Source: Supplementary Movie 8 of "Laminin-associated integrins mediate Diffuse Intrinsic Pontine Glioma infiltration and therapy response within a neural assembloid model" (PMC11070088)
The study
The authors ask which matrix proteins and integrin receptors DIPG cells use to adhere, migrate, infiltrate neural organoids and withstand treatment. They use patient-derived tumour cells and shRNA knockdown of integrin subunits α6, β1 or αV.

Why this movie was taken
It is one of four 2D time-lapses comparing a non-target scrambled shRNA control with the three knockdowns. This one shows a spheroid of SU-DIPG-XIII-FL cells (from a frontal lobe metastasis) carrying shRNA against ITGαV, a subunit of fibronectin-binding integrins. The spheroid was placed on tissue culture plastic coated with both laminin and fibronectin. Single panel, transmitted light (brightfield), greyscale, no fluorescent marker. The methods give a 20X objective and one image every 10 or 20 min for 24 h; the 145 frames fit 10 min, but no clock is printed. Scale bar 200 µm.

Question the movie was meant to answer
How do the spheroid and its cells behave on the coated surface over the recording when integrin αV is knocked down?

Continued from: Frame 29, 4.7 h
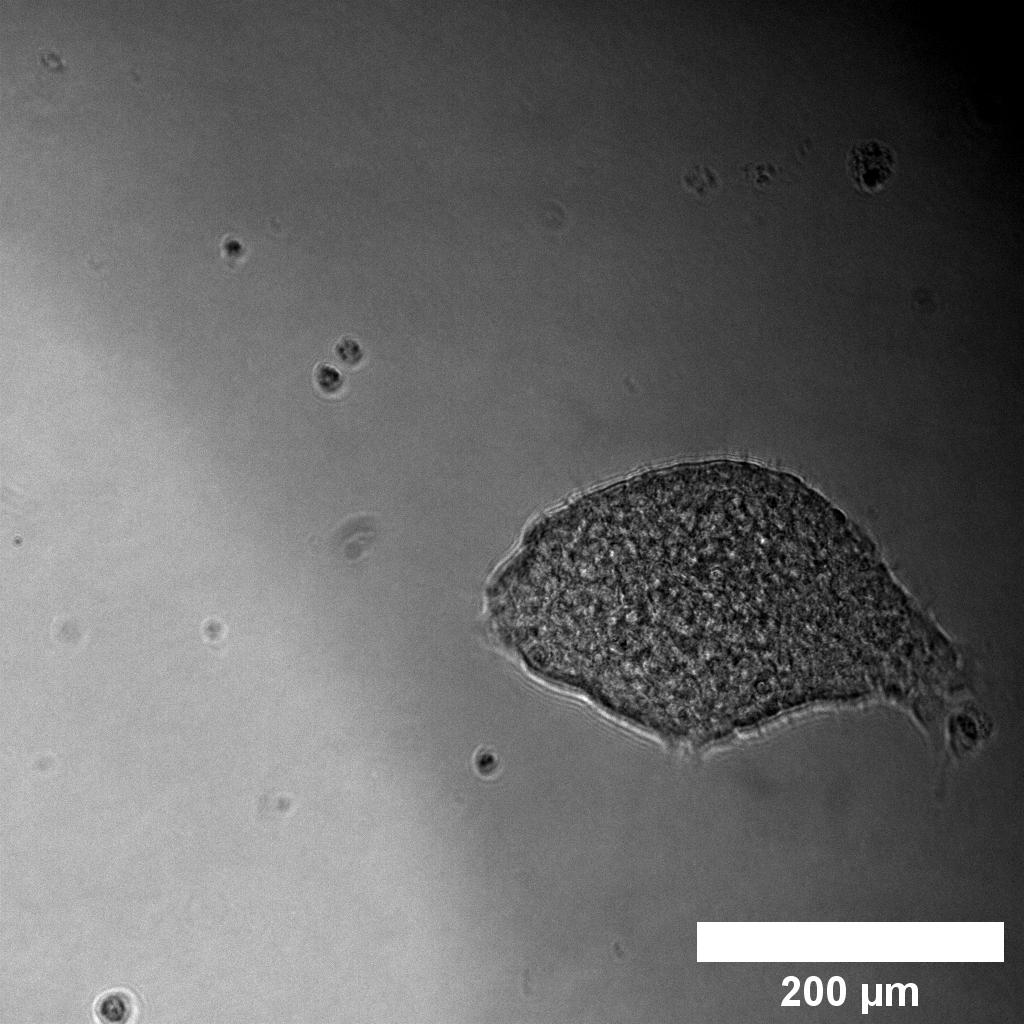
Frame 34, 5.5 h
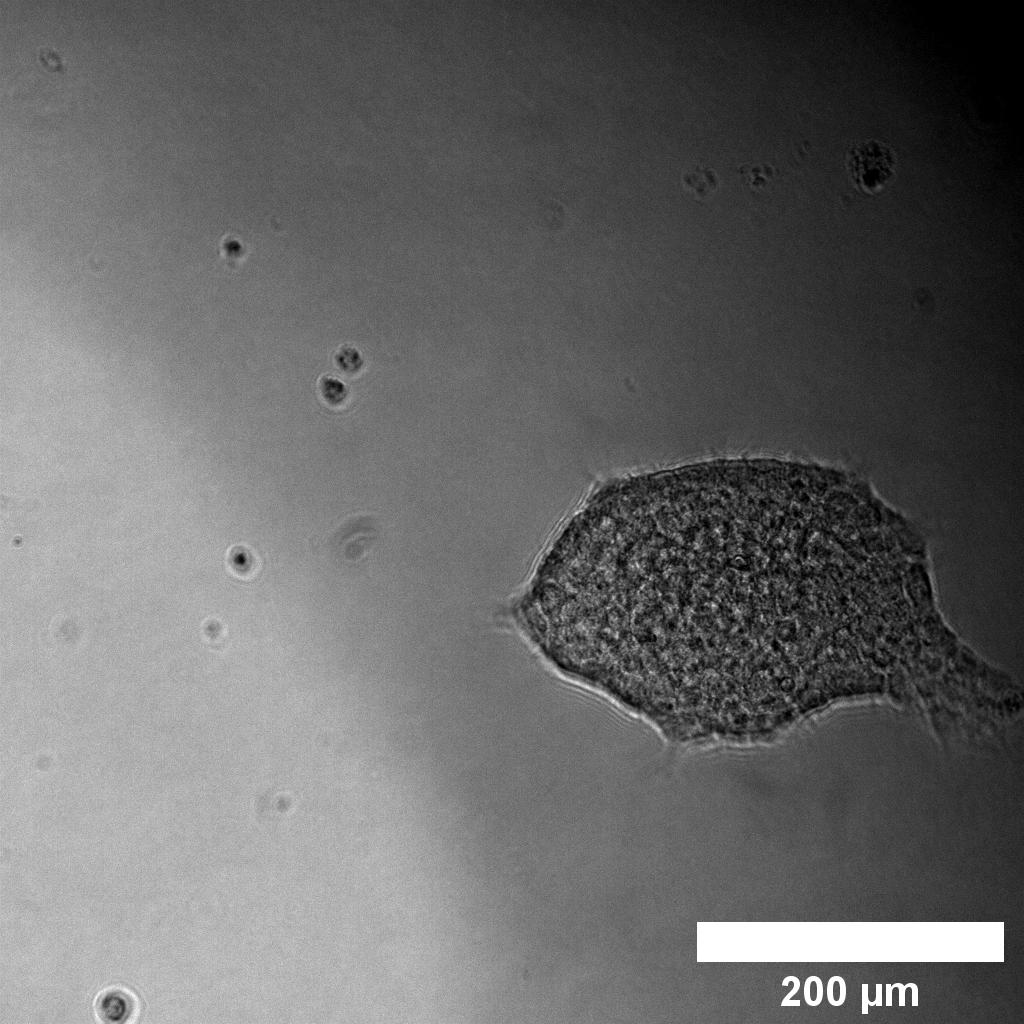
The spheroid is now sending a collective stream of cells out through its front, while the bulk is drawn after it. At the corner facing the captured clump, cells form a neck roughly 45 µm wide that reaches the field edge by about 5.2 h. The dark captured cell is carried outward at the stream's tip and is still just visible against the edge at 5.5 h, so it was not simply reeled in. The mass and its neck now span at least 330 µm. Adhesive traction by cells at the front is the likeliest cause, with cell-cell junctions keeping the stream joined to the mass.

The far end trails about 15 to 20 µm forward, mostly after 5.2 h, tapering to a point with fine fibres left outside it. This fits a rear adhesion slipping under load. The small lower process lengthens until 5.0 h, then shortens, while the upper front flank bulges into an angular shoulder with several fine projections.

Remaining integrins or residual αV probably provide this grip, so targeting αV has not prevented outward cell movement. Whether any cell has left cannot now be judged, because the front lies out of view.

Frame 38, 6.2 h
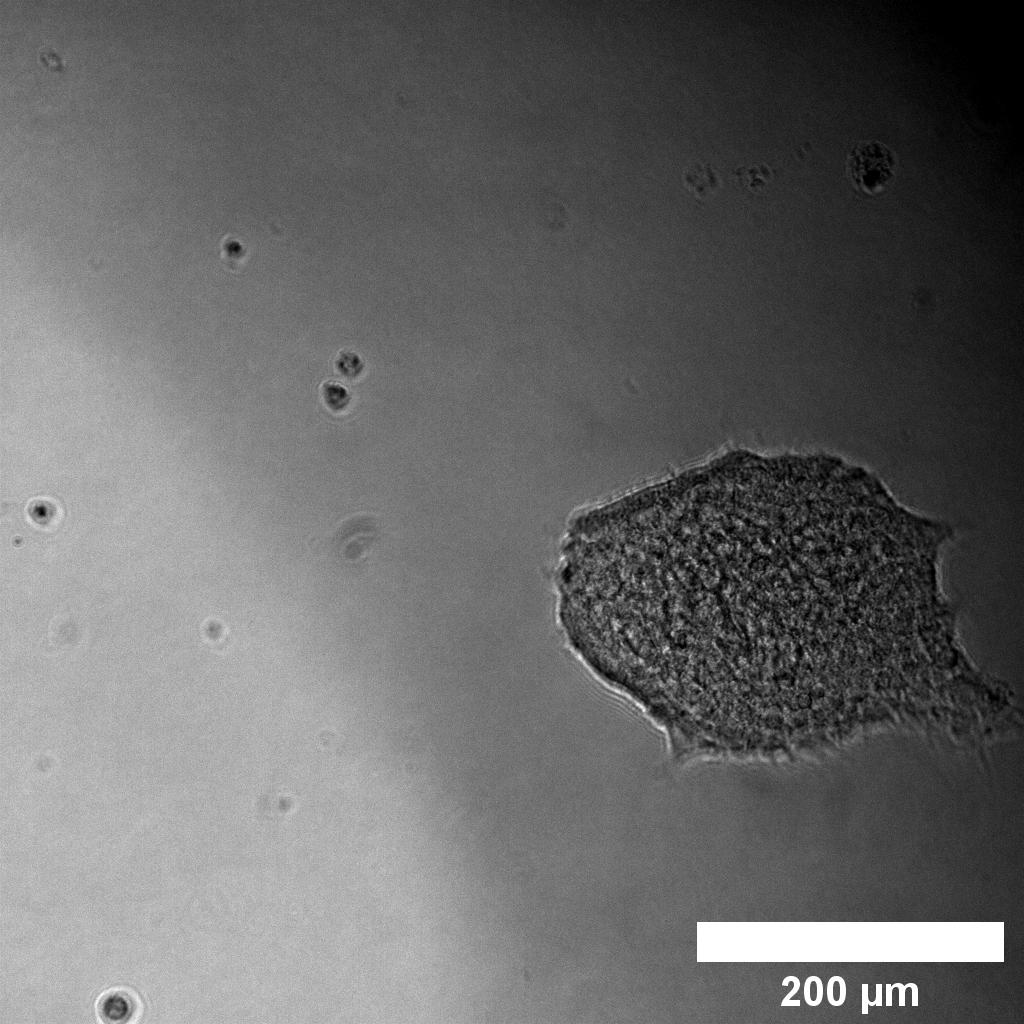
The spheroid's rear grip has given way, and the mass is broadening while its neck shortens. The pointed rear jumps about 20 µm forward by 5.7 h, rounds up, then creeps only slightly farther, as expected when a loaded adhesion fails and cortical tension takes over.

The front slips back by at least 18 µm into view by 5.7 h, carrying a dark mass at its tip that is probably the captured cell, and returns close to the field edge by 6.2 h. The stream of cells has therefore stalled, its grip is not firm, and the captured cell has probably stayed joined to it. No detached cell is visible ahead of it, though the edge limits that view.

Protrusion is now spread over several sites. The upper rear corner grows a spike by 5.8 h that is lost by 6.0 h, the front shoulder then sharpens to a point, the lower process holds, and fringe fills the hollow beneath the neck. The body widens from about 185 to 203 µm. Remaining integrins probably support these turning-over contacts; whether αV loss makes them short-lived needs the control.

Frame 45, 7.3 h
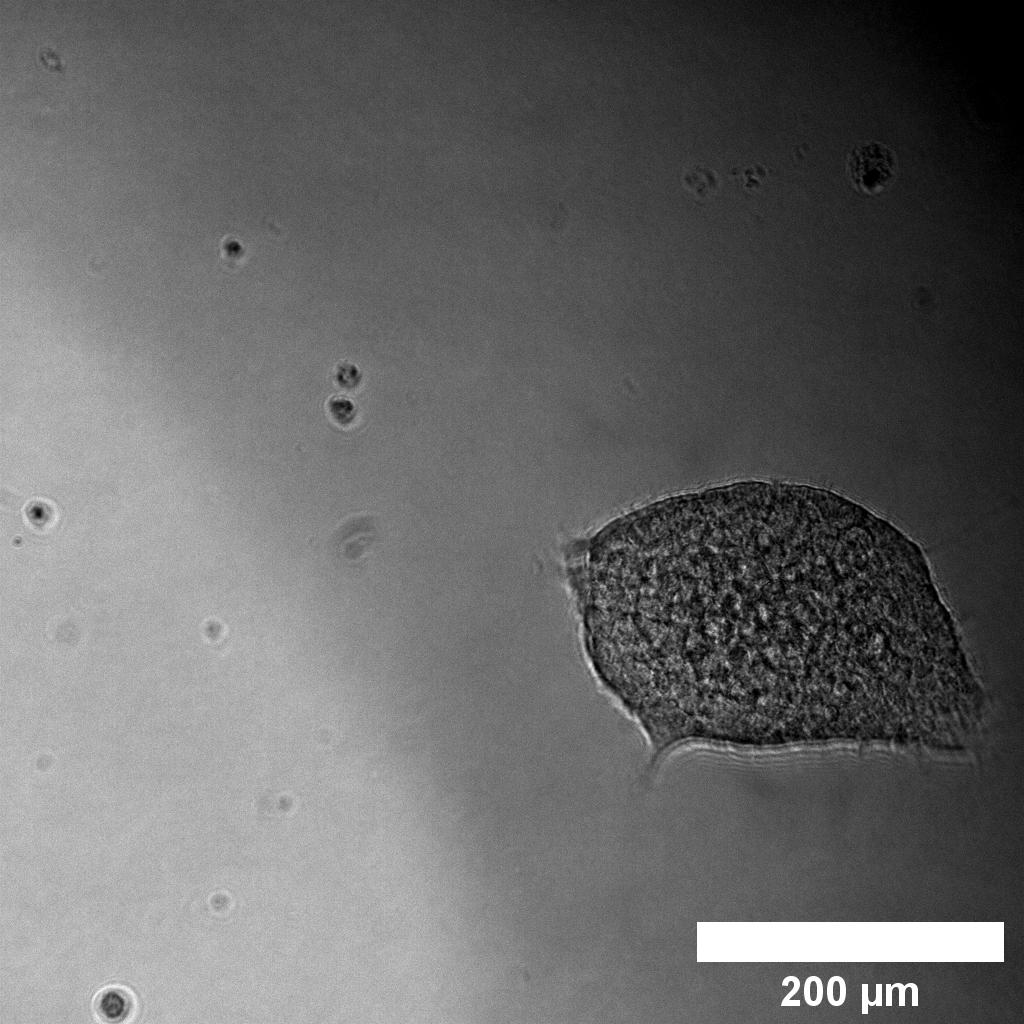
The spheroid loses grip in stages and contracts into a narrower, slanting body slung between three remaining corners. The front neck withdraws first, roughly 25 µm between 6.3 and 6.7 h, then holds as a blunt corner. This strip is now in view and shows no cell left behind, so the stream was probably pulled back through intact cell-cell junctions rather than dispersing.

As the neck fails, the rear upper corner grows a spike by 6.7 h and the lower process lengthens, then holds, while the margin between it and the front straightens as if under tension. The upper rim and front shoulder stay angular until 7.0 h, then recoil about 20 µm, mostly within 10 min, into a smooth arc. This probably reflects adhesions failing together under actomyosin tension. Strands persist outside the rear corner as the body draws inward.

Overall, the footprint shrinks by about a tenth. The width falls to about 170 µm, but the body still spans roughly 285 µm obliquely from rear corner to front corner, so the two corner grips keep it stretched. Internal granularity coarsens, perhaps as cells round up and pile higher, though focus could contribute. Remaining integrins support attachment, but not stable spreading so far.

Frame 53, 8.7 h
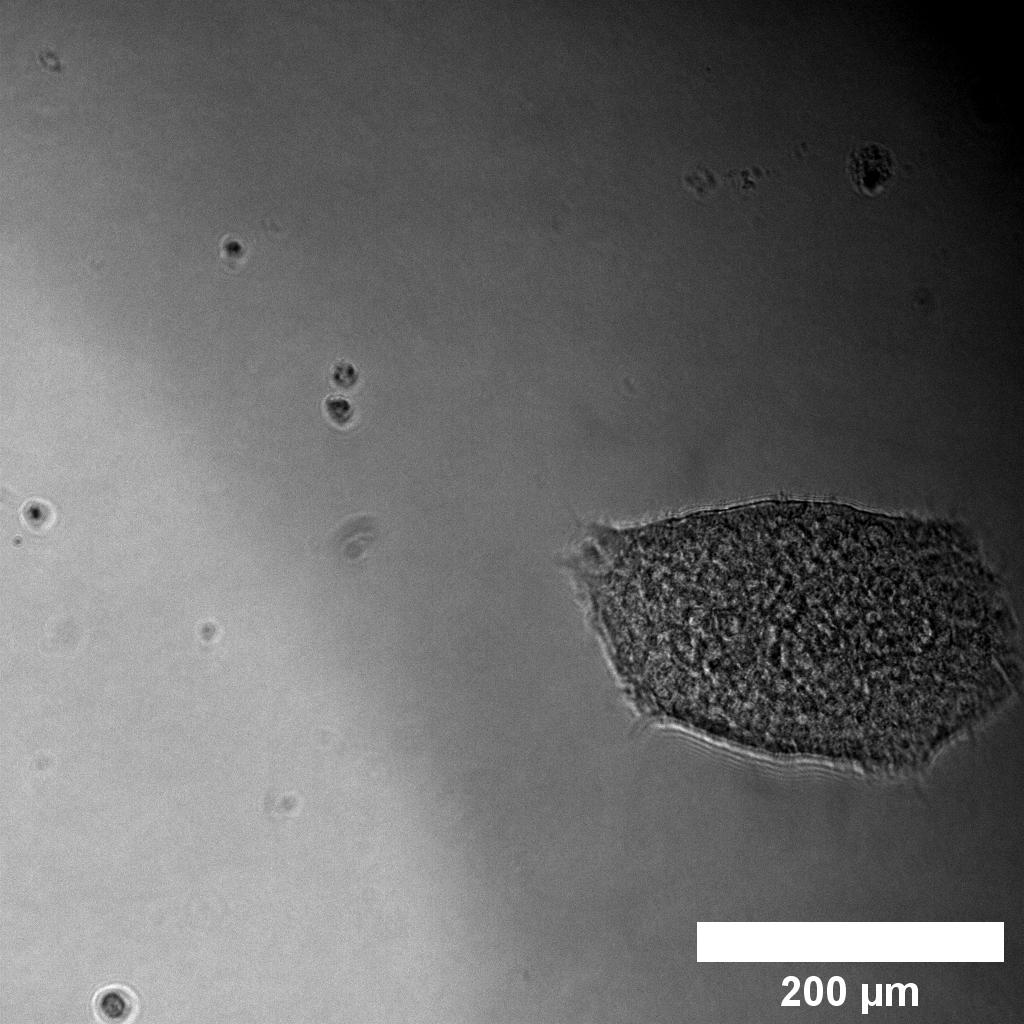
The spheroid is spreading again, replacing a failed grip with a broad, multi-point front. The lower process holds until 7.5 h, then is gone by 7.7 h. The straight margin it held bows into a smooth arc, as expected when a tensed adhesion releases and cortical tension redistributes.

On the opposite flank, rim cells extend a new spike by 7.8 h. The rim between it and the front corner is first concave, then fills outward from about 8.2 h, so cells probably advance between the two grips. By 8.7 h a fringed front, about 150 µm wide, runs from this shoulder to a new lower corner and reaches the field edge, in place of the earlier narrow neck. A small corner also reappears near the lost process.

The rear corner keeps its grip throughout, so the mass stays stretched, spanning at least 290 µm. Remaining integrins or residual αV probably sustain some contacts for longer than an hour. No detached cell is visible, though the edge limits that view.

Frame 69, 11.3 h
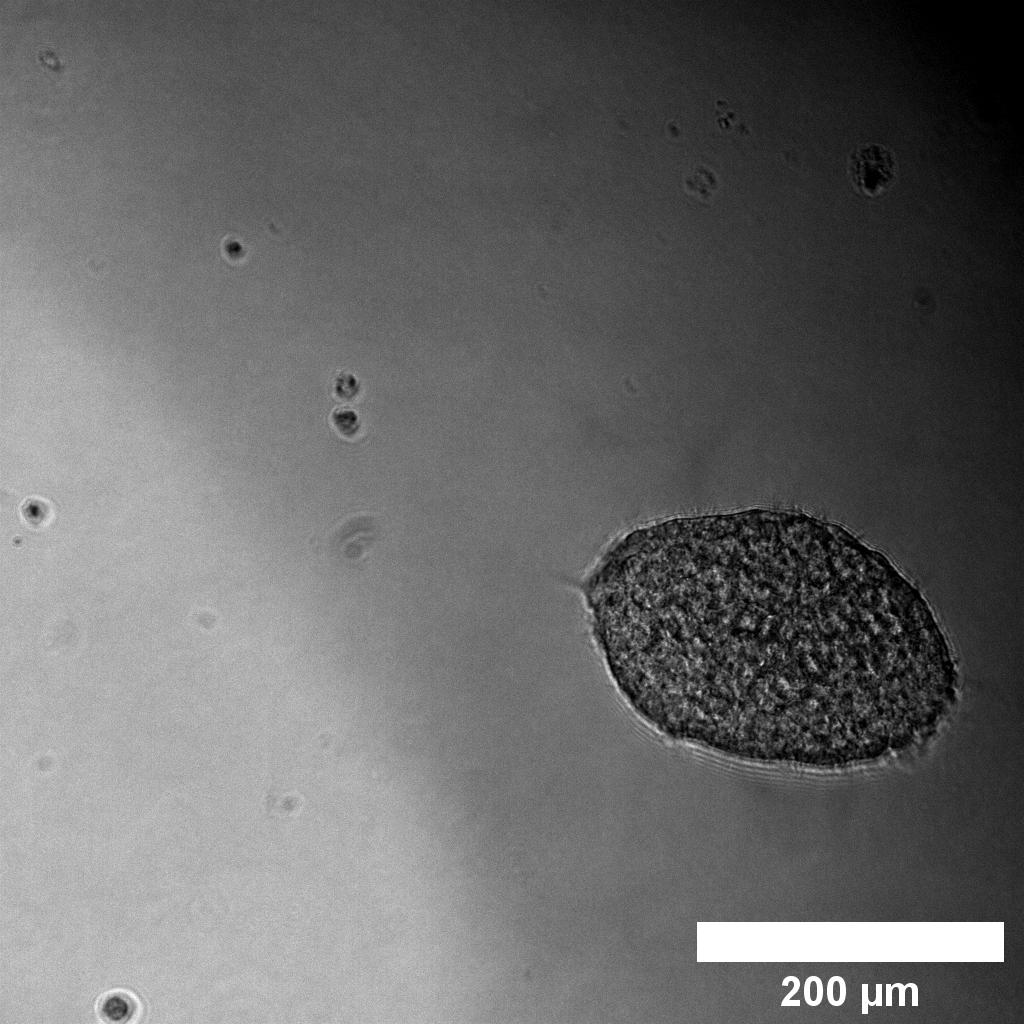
The spheroid loses its broad front and then its corner grips one after another, contracting into a nearly smooth ovoid. The front pulls back about 15 to 20 µm between 9.2 and 9.5 h, and its fringe condenses into a knob at the upper corner. That knob holds at 10.0 h but is gone by 10.5 h, leaving a rounded margin.

The rear corner, which had held for over three hours, narrows and retreats about 20 µm from 9.5 h, then disappears by 10.8 h. As each grip fails, those left probably carry more load, while actomyosin tension and cell-cell cohesion round up the mass. Length falls from about 295 to 245 µm, with no sign of cells left in the vacated strip.

Adhesion is not exhausted. Fine fibres persist at the lower front, and by 11.3 h the rear rim has bulged about 10 µm outward around a new thin process. Remaining integrins thus probably allow repeated attachment; the long-lived rear contact I stressed earlier proved temporary.

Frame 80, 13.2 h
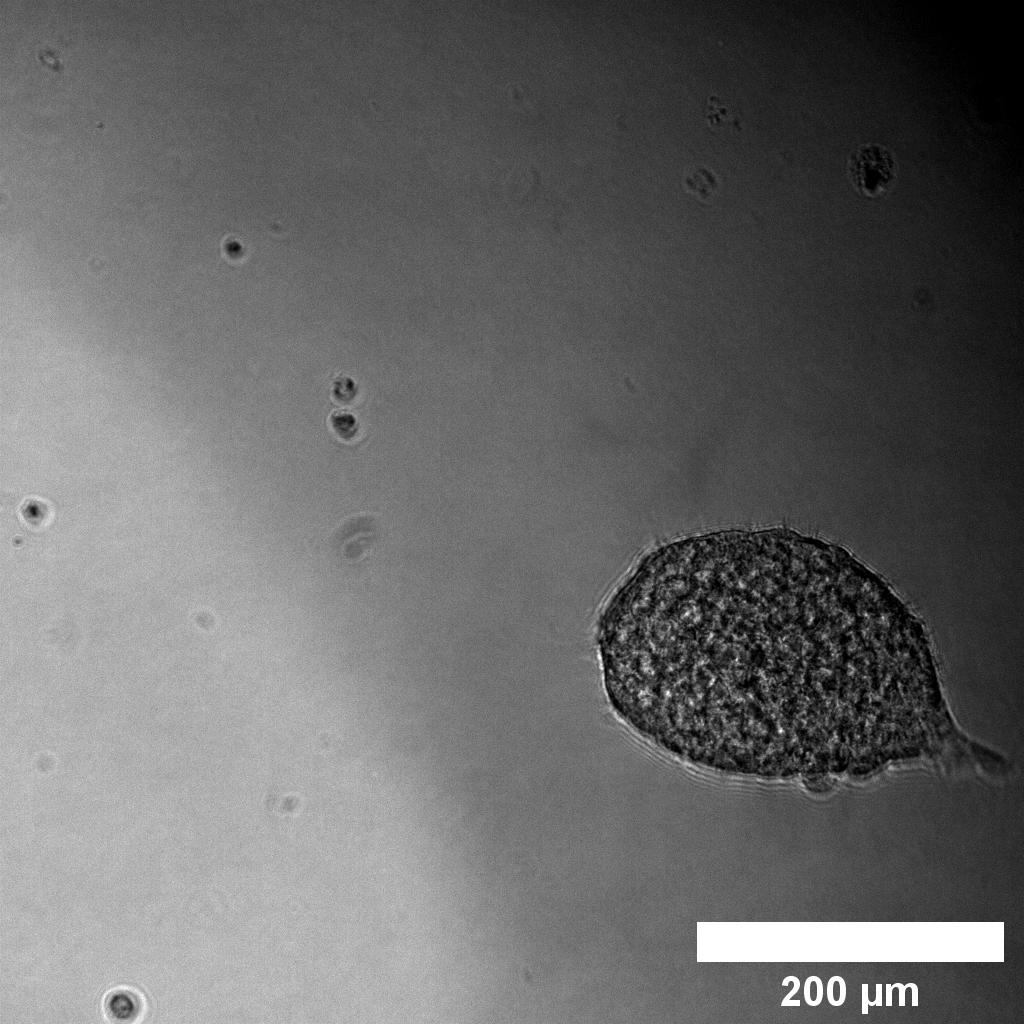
The spheroid exchanges its weak rear contacts for one narrow leading process, again at the lower front, where fine fibres had persisted. A knob there by 11.7 h becomes a fringed fan by 12.3 h, then draws out into a stalk that reaches about 45 to 50 µm beyond the body by 13.2 h. Its dark, elongated tip is probably one or a few cells crawling while junctions tether them to the mass. The front flanks straighten and turn concave toward the stalk, as expected if it carries tension.

At the rear, thin processes come and go until 12.5 h. All are gone by 12.8 h, when that end rounds up and shifts roughly 5 to 10 µm forward, so weak contacts there probably slip under this pull.

A rounded, granular bulge appears on the lower margin by 12.2 h and lasts until about 12.8 h. At 13.0 h it has shrunk to two small lobes and a smoother dome has swollen beside it; at 13.2 h only the dome remains. This swelling and replacement suits slow, repeated blebbing better than one protruding cell. Remaining integrins or residual αV thus still support outward movement, but no cell has visibly detached.

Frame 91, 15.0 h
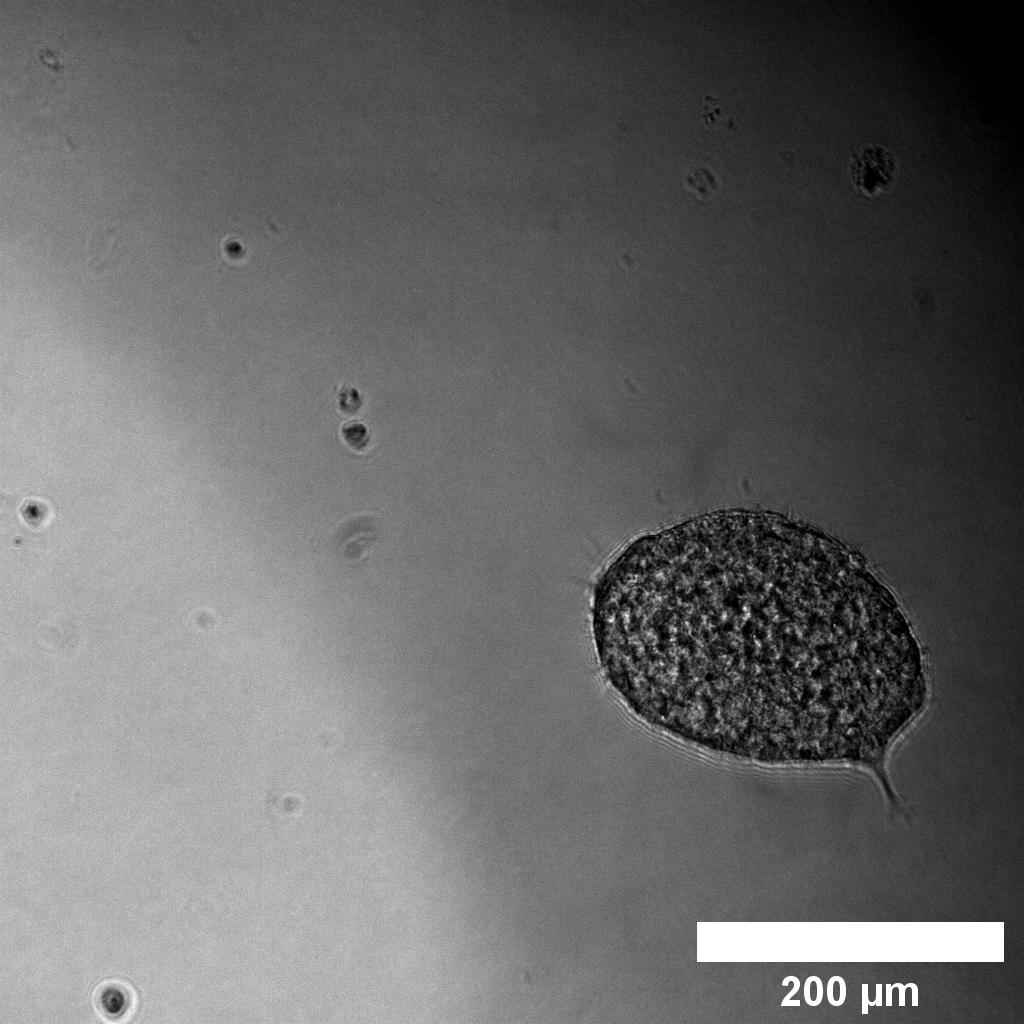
The spheroid stretches out a leader cell for more than an hour, then loses that grip and takes the cell back. By 13.8 h the stalk's tip is a distinct spindle-shaped cell, as expected for a crawling cell tethered by a thin neck. It reaches the field edge around 14.0 h while the spheroid's rear moves about 10 µm forward, consistent with traction.

The rear then eases back, slowly at first, by roughly 15 µm in all. Between 14.7 and 14.8 h the tether shortens abruptly: the cell, which had reached about 50 µm beyond the rim, is now a compact body lying against the front. By 15.0 h it can no longer be told apart and the front is round. The leader cell was thus pulled back, still joined, rather than breaking away. Failure of its matrix grip under tension is the likeliest cause, followed by merging or being covered.

A thin process emerging beside the stalk by 14.0 h lengthens to about 35 µm and becomes the main remaining anchor, so remaining integrins or residual αV probably still support new contacts.

The dome on the lower margin gives way to two small lobes at 13.5 h and is gone by 13.7 h, as expected for blebs that subside.

